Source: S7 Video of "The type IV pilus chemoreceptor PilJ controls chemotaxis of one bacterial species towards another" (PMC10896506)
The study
The authors delete or alter genes of Pil-Chp, a putative chemosensory system for type IV pili, in the bacterium Pseudomonas aeruginosa. They film single cells to see how they move on a surface by twitching (pilus-based motility) near Staphylococcus aureus, which secretes peptides.

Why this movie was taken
It shows a P. aeruginosa mutant lacking pilK, which encodes the enzyme predicted to add methyl groups to the putative receptor PilJ, grown with wild type S. aureus under an agarose pad. Single panel, phase contrast, 100x oil objective, no fluorescent marker; bacteria look dark. S. aureus cells are cocci (round); the elongated cells are P. aeruginosa. One output frame every 40 s; printed clock 3:00:00 to 5:26:40 (h:min:s). Scale bar 10 µm. Unsure: the caption says 4 hours starting two hours after inoculation, which does not match the clock; the timing fits better the caption of another video, of a pilK flgK double mutant (also without flagella).

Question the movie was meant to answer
How do P. aeruginosa cells lacking pilK behave over time when S. aureus is nearby?

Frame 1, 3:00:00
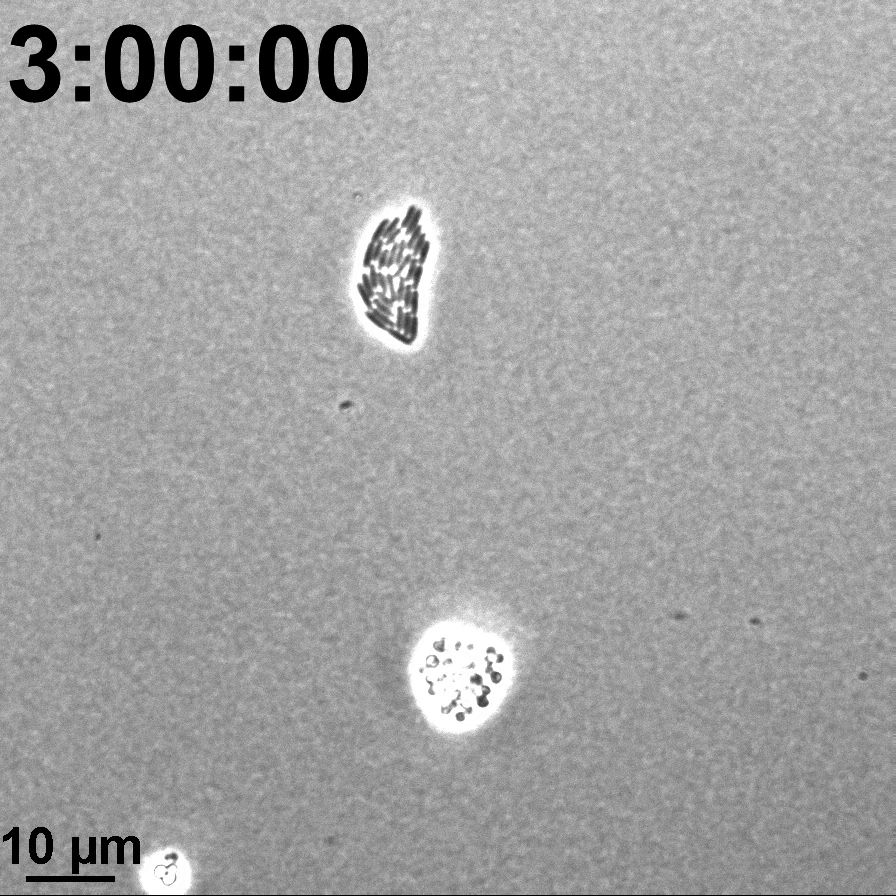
Two species are growing as separate microcolonies pressed between agarose and glass. The *P. aeruginosa* cells, a few dozen rods packed side by side in one layer, probably descend from one or a few founders whose daughters stayed together after division. The nearest *S. aureus*, a rounded cluster of cocci, lies about 30 µm away, with a smaller group farther off; its strong halo suggests a thicker cluster, so its cells are hard to count.

Rods twitch by extending type IV pili, attaching them and retracting them with ATP-driven motors. In other work, wild-type cells near *S. aureus* leave their raft as single cells and move toward the cocci, guided by secreted peptides. Pil-Chp is thought to relay that signal: the putative receptor PilJ controls the kinase ChpA, which acts through response regulators on pilus extension and retraction. By analogy with other chemoreceptors, methylation by PilK should adjust PilJ's sensitivity, letting cells compare present with past signal. Without PilK, cells might fail to move, or move without holding a course.

At 3:00:00 the rods are still a cohesive raft, with none alone between the colonies. One frame cannot show whether they lack motility or simply have not started exploring.

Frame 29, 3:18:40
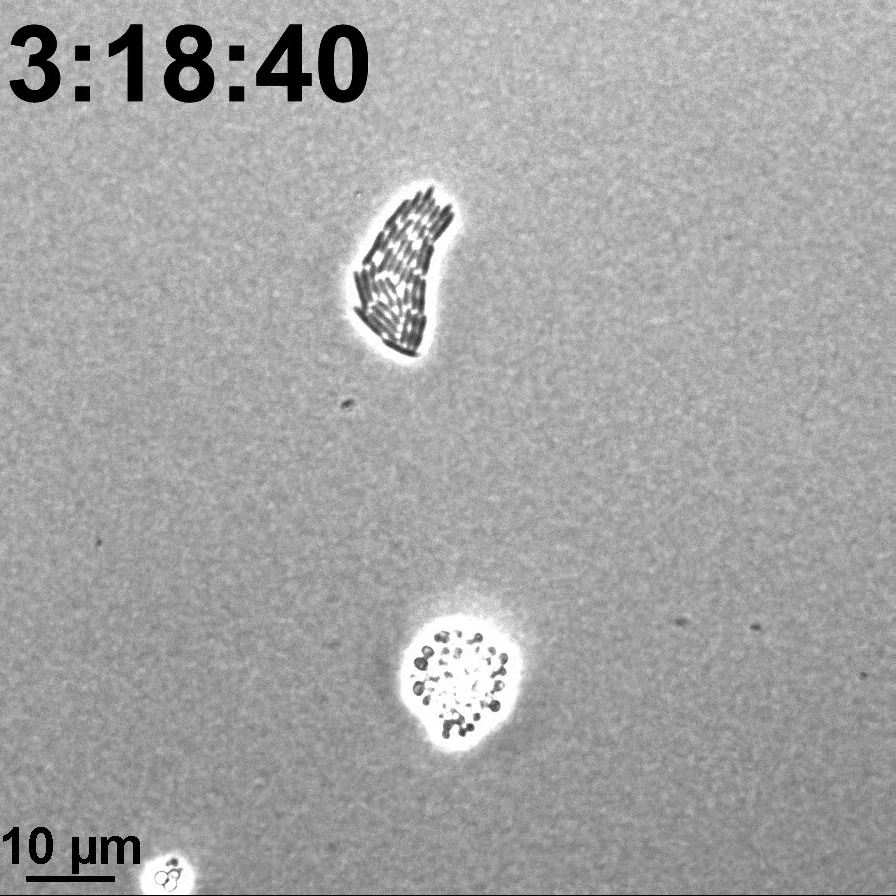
The *P. aeruginosa* raft is growing rather than dispersing. Its rods lengthen, and probably divide, while packed side by side, so the raft's area rises by almost half in under 19 minutes. Because most rods lie along the raft's long axis, their elongation pushes the two ends apart, from about 15 to 19 µm; the raft also widens by roughly a fifth as rods slip in beside one another. Its far end advances more than the end facing *S. aureus* and curves to one side, as a few rods slide past their neighbours and jut out from the edge.

This slow spreading needs no pilus-driven travel. In other work, twitching rods can cover several micrometres within a few minutes, whereas here no rod has left the raft. Small pilus tugs among neighbours could still help the sliding, and 40 s sampling could miss brief ones.

The *S. aureus* cluster also enlarges and bulges on its far side, so the cocci are still growing. The rods show no bias toward them, but departure may simply not have begun, so a *pilK* defect cannot yet be inferred.

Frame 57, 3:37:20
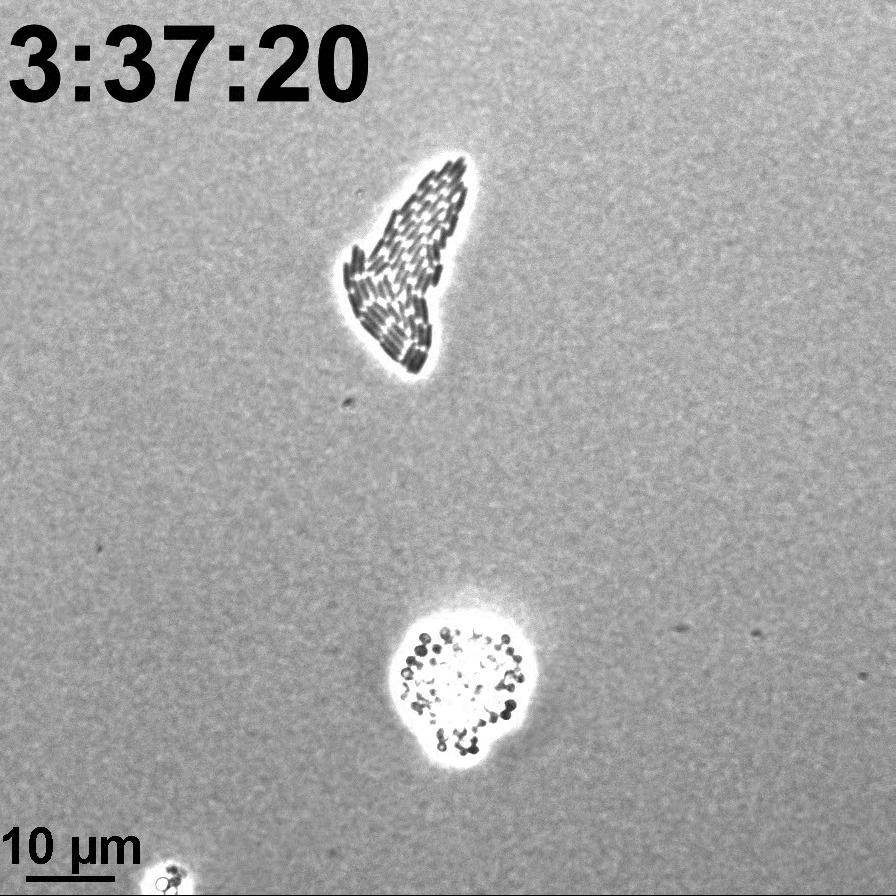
The *P. aeruginosa* raft is still spreading by growth, with no sign of exploration. Its rods lengthen and add neighbours, almost certainly by division, and carry the raft from about 19 to 25 µm long. The extension is steady rather than in bursts. The end away from *S. aureus* advances about 4 µm and the near end only about 1 µm once slow stage drift is allowed for, so nothing draws the raft toward the cocci.

The raft now has two differently oriented groups of rods, meeting at a bend. A few rods at this junction slide outward as a side spur, probably because growth pressure there cannot be relieved along one shared axis. Pilus pulling could contribute, but the spur stays attached and points away from the cocci.

*S. aureus* keeps growing and its bulge becomes a distinct lobe, so any secreted peptide source is probably increasing. Still no rod leaves. That is not yet unusual: in earlier work wild-type cells near *S. aureus* also stayed in a raft until about four and a half hours after inoculation (PMC6910820), so staying together now says nothing about loss of PilK.

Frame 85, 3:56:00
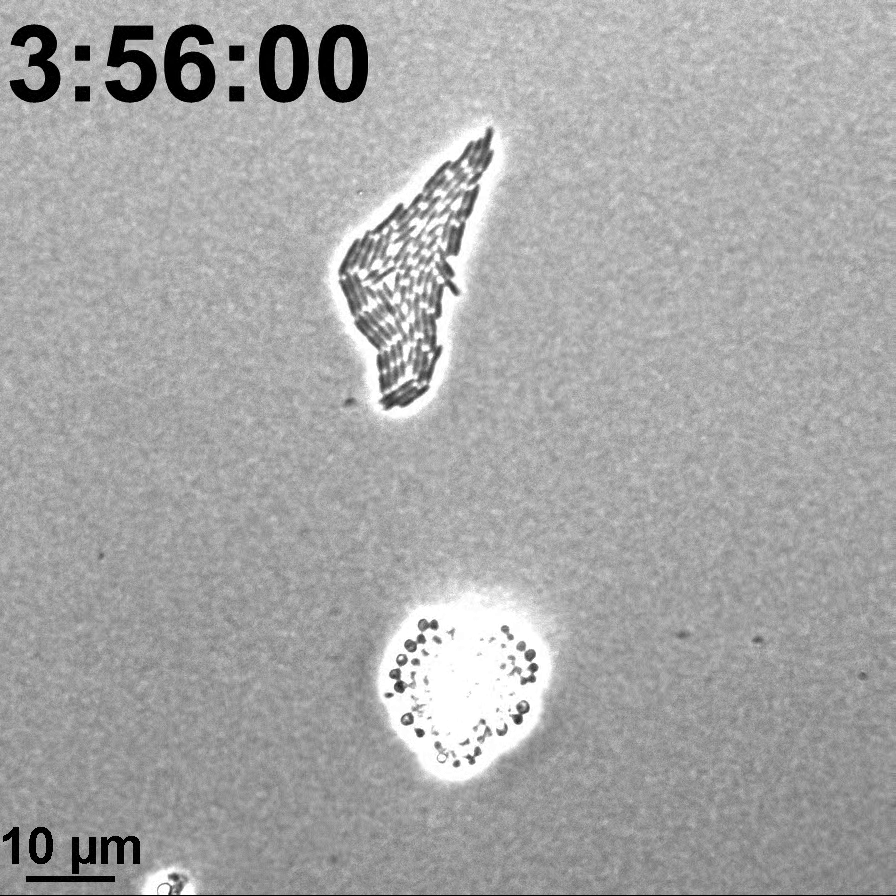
The *P. aeruginosa* raft keeps expanding by growth, from about 25 to 33 µm long, and its packing now buckles in places. Both ends advance, the far end by about 5 µm and the end facing *S. aureus* by about 3 µm after allowing for stage drift. Growth thus pushes the raft at least as far from the cocci as toward them, which argues against attraction, although it still narrows the gap. At the near tip, the leading rods gradually turn until they lie across the raft, probably because rods elongating behind them push unevenly.

The side spur at the bend is absorbed as neighbouring rods fill the notch, supporting crowding rather than the start of an exit. On the opposite flank, a rod flips outward within 40 s at about 3:43 and stays attached for the remaining 13 minutes. Such a quick flip could be stored growth pressure levering it out or a pilus tug, but sustained twitching would probably have carried it off.

The *S. aureus* cluster broadens around its lobe, so the likely peptide source is still growing. Nearly an hour in, no rod is seen exploring alone.

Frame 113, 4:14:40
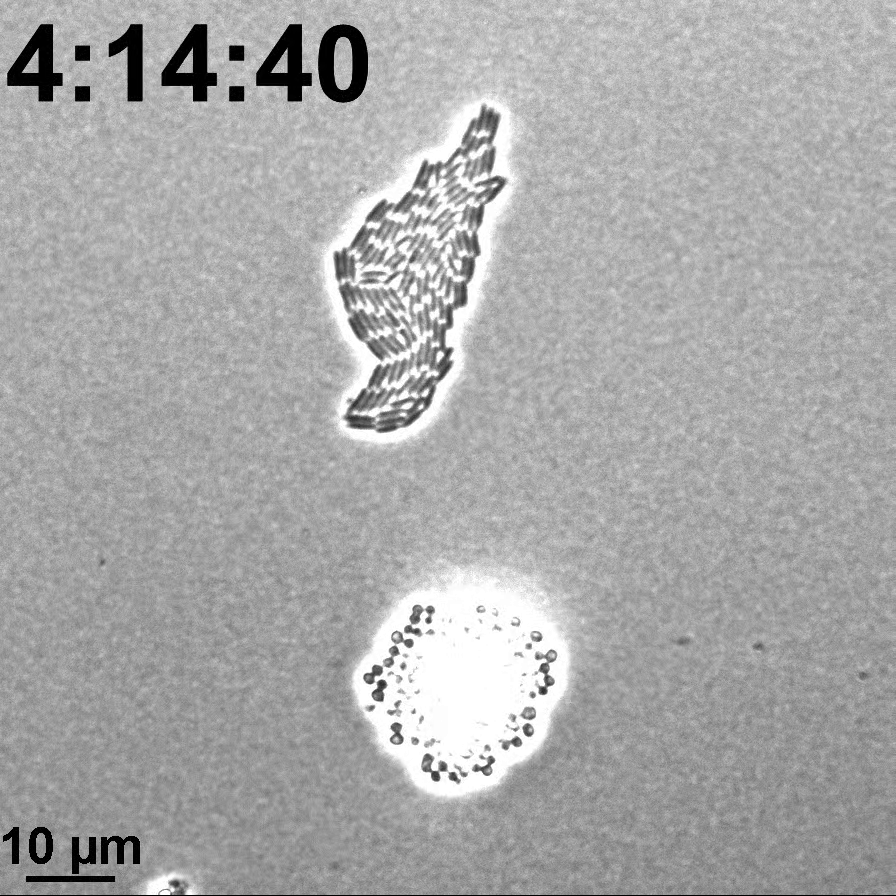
The *P. aeruginosa* raft is still growing as a coherent sheet, but its growth now goes increasingly into width and bending. It lengthens from about 33 to 39 µm, less than in the previous interval, while its middle broadens by roughly 2 µm. Elongating rods probably meet more resistance along the lengthening raft, so blocks of aligned cells turn and shear.

The block nearest *S. aureus* shows this best: its rods tilt together and its tip swings about 4 µm sideways, gradually forming a bent foot. Allowing for stage drift, the tip moves only about 2 µm toward the cocci while the opposite end moves about 3 µm away, so attraction is not needed to explain it.

The rod levered out earlier rejoins the flank by about 4:13, as the edge fills in around it. A new crosswise spur emerges near the far end from about 3:58 and also stays attached. Both fit crowding better than exploration. *S. aureus* broadens all round, yet no rod is seen leaving.

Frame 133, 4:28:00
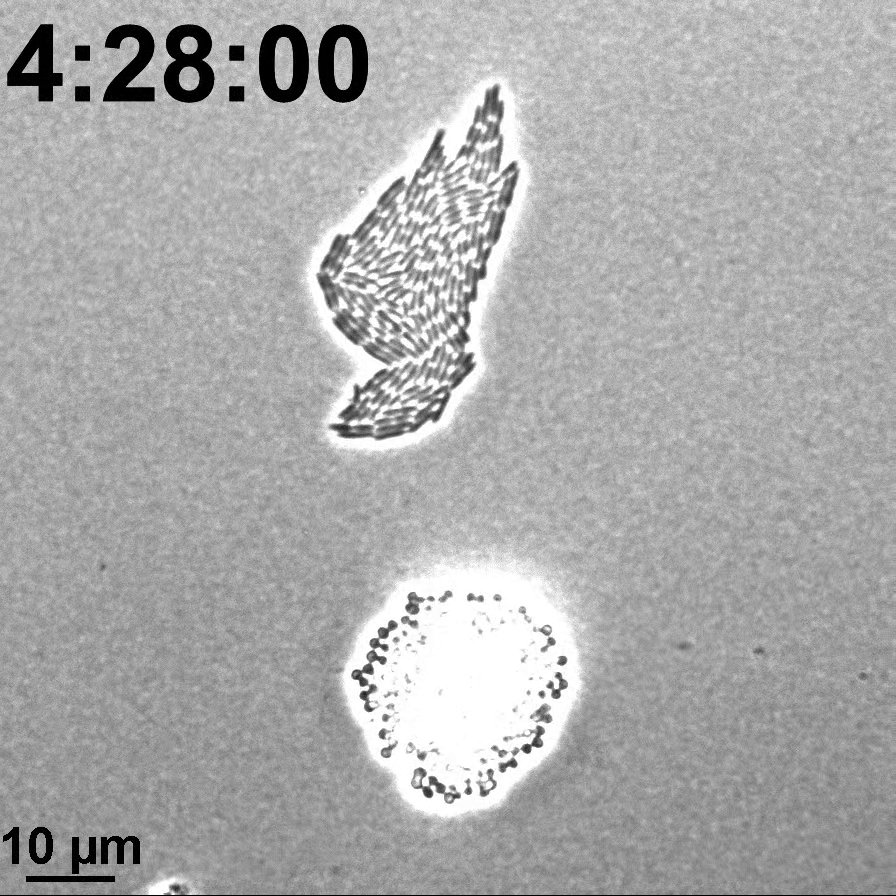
The *P. aeruginosa* raft continues to expand by growth, and its edge now frays into prongs without releasing cells. The raft lengthens from about 39 to 43 µm and its middle widens by roughly 3 µm. At the end away from *S. aureus*, short files of rods slide along their neighbours: one prong extends gradually by about 4 µm, while the crosswise spur turns parallel to the raft axis by about 4:23. Aligned files probably offer an easy path for relieving growth pressure. Pilus pulling could help, but the most advanced prongs point away from the cocci.

In the middle, the sharp boundary between rod blocks softens into a fan as cells rotate. The foot shears against the main raft at the waist and stretches sideways, but after allowing for stage drift it hardly advances toward *S. aureus*. One rod tips outward from the foot at 4:28 but stays attached. The cocci keep multiplying, and their expansion does most of the work of narrowing the gap to about 17 µm, yet this proximity still brings no visible departure.

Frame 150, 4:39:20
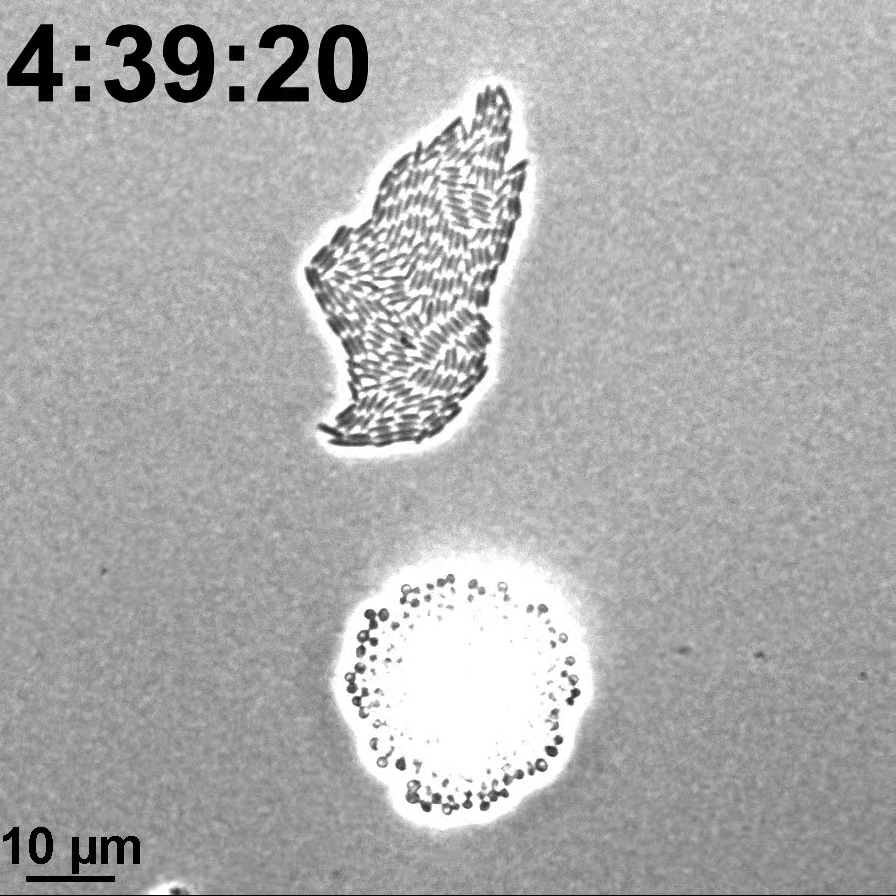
The *P. aeruginosa* raft is now relieving growth pressure by closing its own gaps rather than reaching outward. It barely lengthens, while the waist widens from roughly 9 to 15 µm. Rods along the notch between foot and main raft shift until about 4:35; then the notch largely closes within two minutes, and the rod that had tipped outward is lost among its neighbours. That is faster than elongation alone, so the blocks probably slipped suddenly under stored pressure. Pilus pulling across the notch is a real alternative; this step does not exclude pilus activity.

At the far end, the prongs merge at their bases and a patch of rods lies across its neighbours. A small dark spot near the old waist could be a cell tipping upright under compression, but this is uncertain.

The gap to *S. aureus* narrows to about 15 µm, mostly because the cocci expand. One rod now juts from the foot's tip, still attached, and none is seen leaving.

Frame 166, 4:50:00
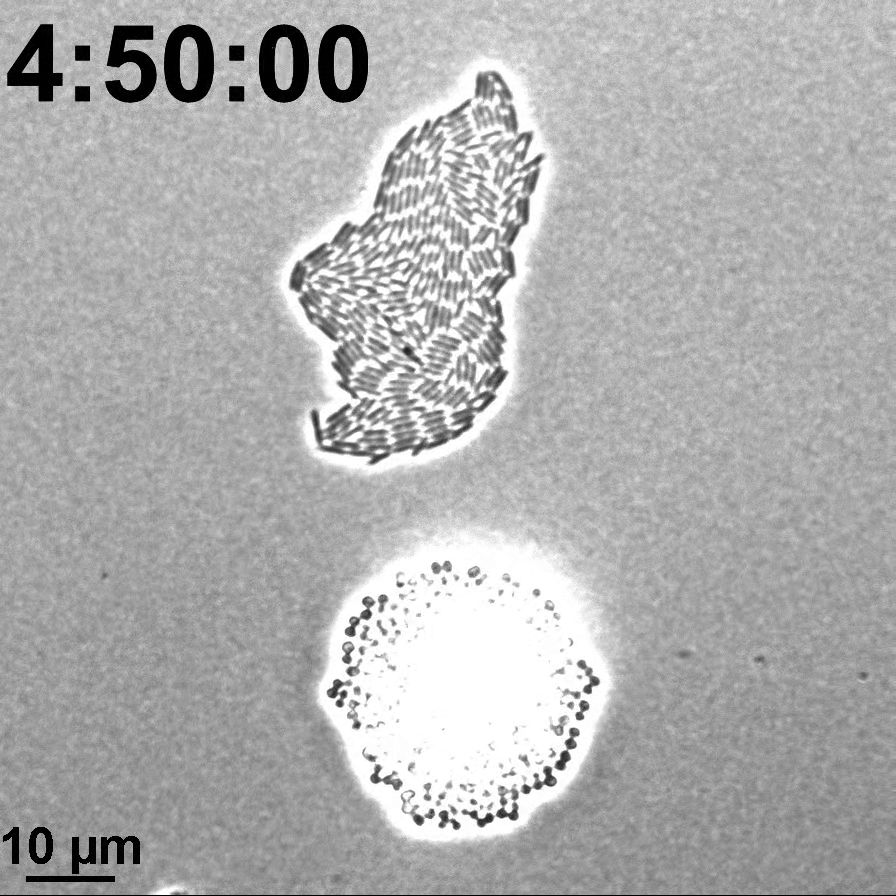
The *P. aeruginosa* raft resumes spreading in all directions, as expected if growth pressure builds throughout it. It lengthens from about 44 to 46 µm and its middle widens by roughly 4 µm. The gap between the far prongs fills in, while small blocks along the flanks turn partly outward, leaving a jagged edge. Above the foot, one block bulges sideways and opens a new notch, so closing the earlier one relieved pressure only locally.

The rod at the foot's tip gradually pivots until it points away from *S. aureus*, still attached at its base. Neighbours pushing that base could turn it; weak pilus pulling is possible, but it gains no ground toward the cocci. The dark spot persists and sharpens, so it is a lasting feature, perhaps a tilted or dying cell.

*S. aureus* also expands, pushing out two lateral bulges. The gap is now about 11 µm, narrowed by both colonies' growth, and still no rod is seen leaving.

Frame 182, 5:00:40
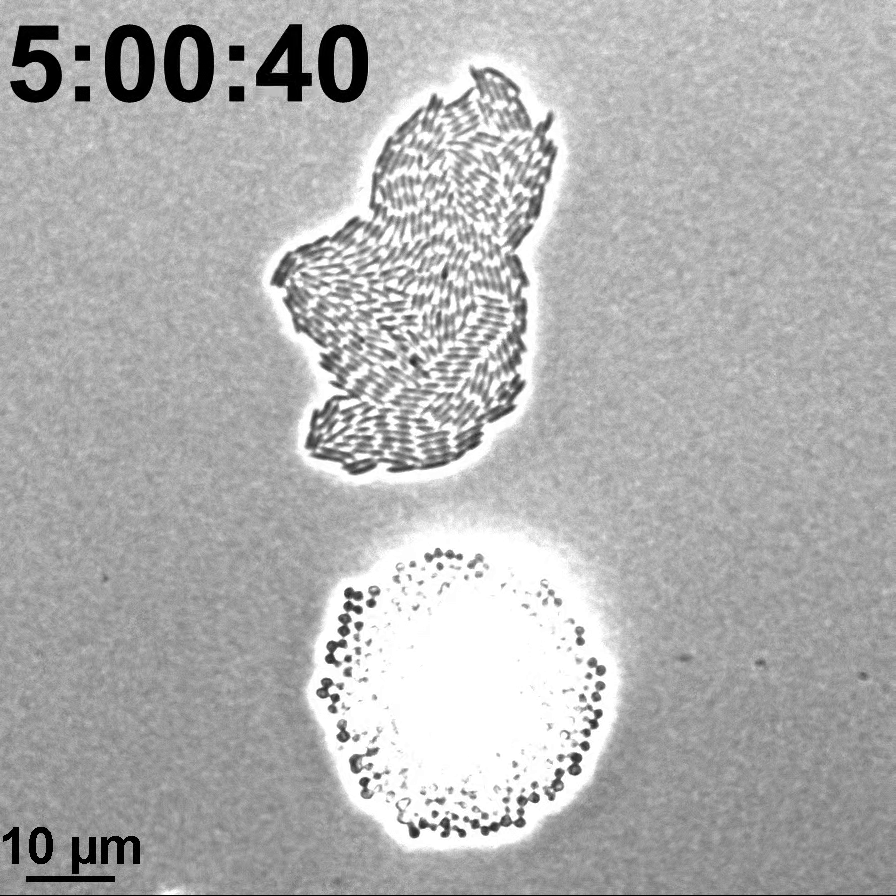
The *P. aeruginosa* raft is still growing, mostly in width now, and its crowded interior may be starting to buckle out of the plane. The middle widens from about 26 to 29 µm while length gains only 1 to 2 µm, leaving a neck below the lobe farthest from *S. aureus*. Several new dark spots, each about one cell across, appear inside the raft around 4:55, and at least one persists beside the older spot. Rods tipped upright by in-plane compression would look like this, as in other confined colonies before a second layer forms, but dying cells remain possible.

On the flank opposite the widest bulge, splayed rods fall back into line with neighbours between about 4:57 and 4:59, faster than elongation alone. Stored pressure probably slipped; pilus pulling is possible. The pivoted rod at the foot's tip is taken back into the edge by 5:00:40.

Both colonies' growth narrows the gap to about 9 µm, and still no rod is seen leaving.

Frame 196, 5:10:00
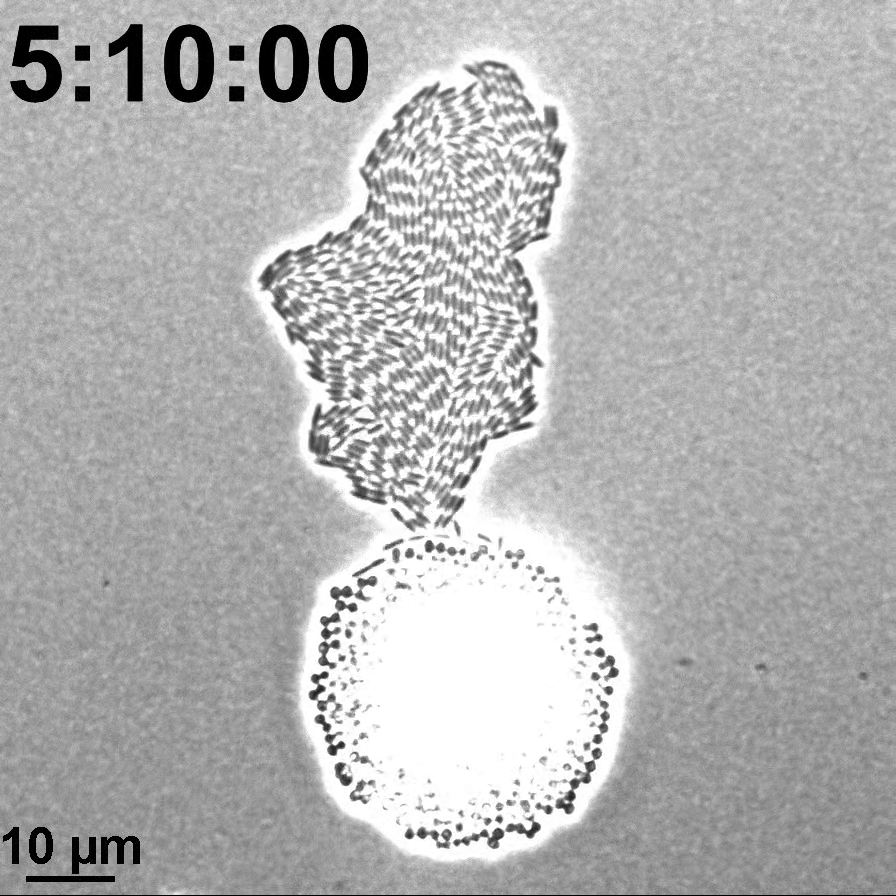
The *P. aeruginosa* raft now reaches *S. aureus* and releases its first visible single rods. From about 5:04 the foot's leading edge sharpens into a point toward the cocci, with one rod protruding at its tip. The gap shrinks from about 9 to 3 µm by 5:08:40, while the opposite end advances only about 1 µm. Within the next 40 s, one rod lies alone against the cluster about 9 µm from where the tip had been, at least 0.2 µm per second, and by 5:10:00 rods behind it align into a wedge that touches the cluster.

This step is too fast for growth, so pilus-driven twitching is plausible, perhaps aided by peptide sensing at short range. The thick *S. aureus* cluster probably also lifts the agarose, opening a fluid-filled channel at its base. Stored pressure could squeeze rods into it, and flagella, if present, could carry them along. In the study's wild-type coculture movie, by contrast, single rods leave the raft across about 15 µm of open agarose.

Inside the raft, dark spots multiply into a short chain until 5:09:20 and vanish by 5:10:00, just as rods behind the wedge flow forward. This favours tilted cells settling flat as pressure falls over dying cells.

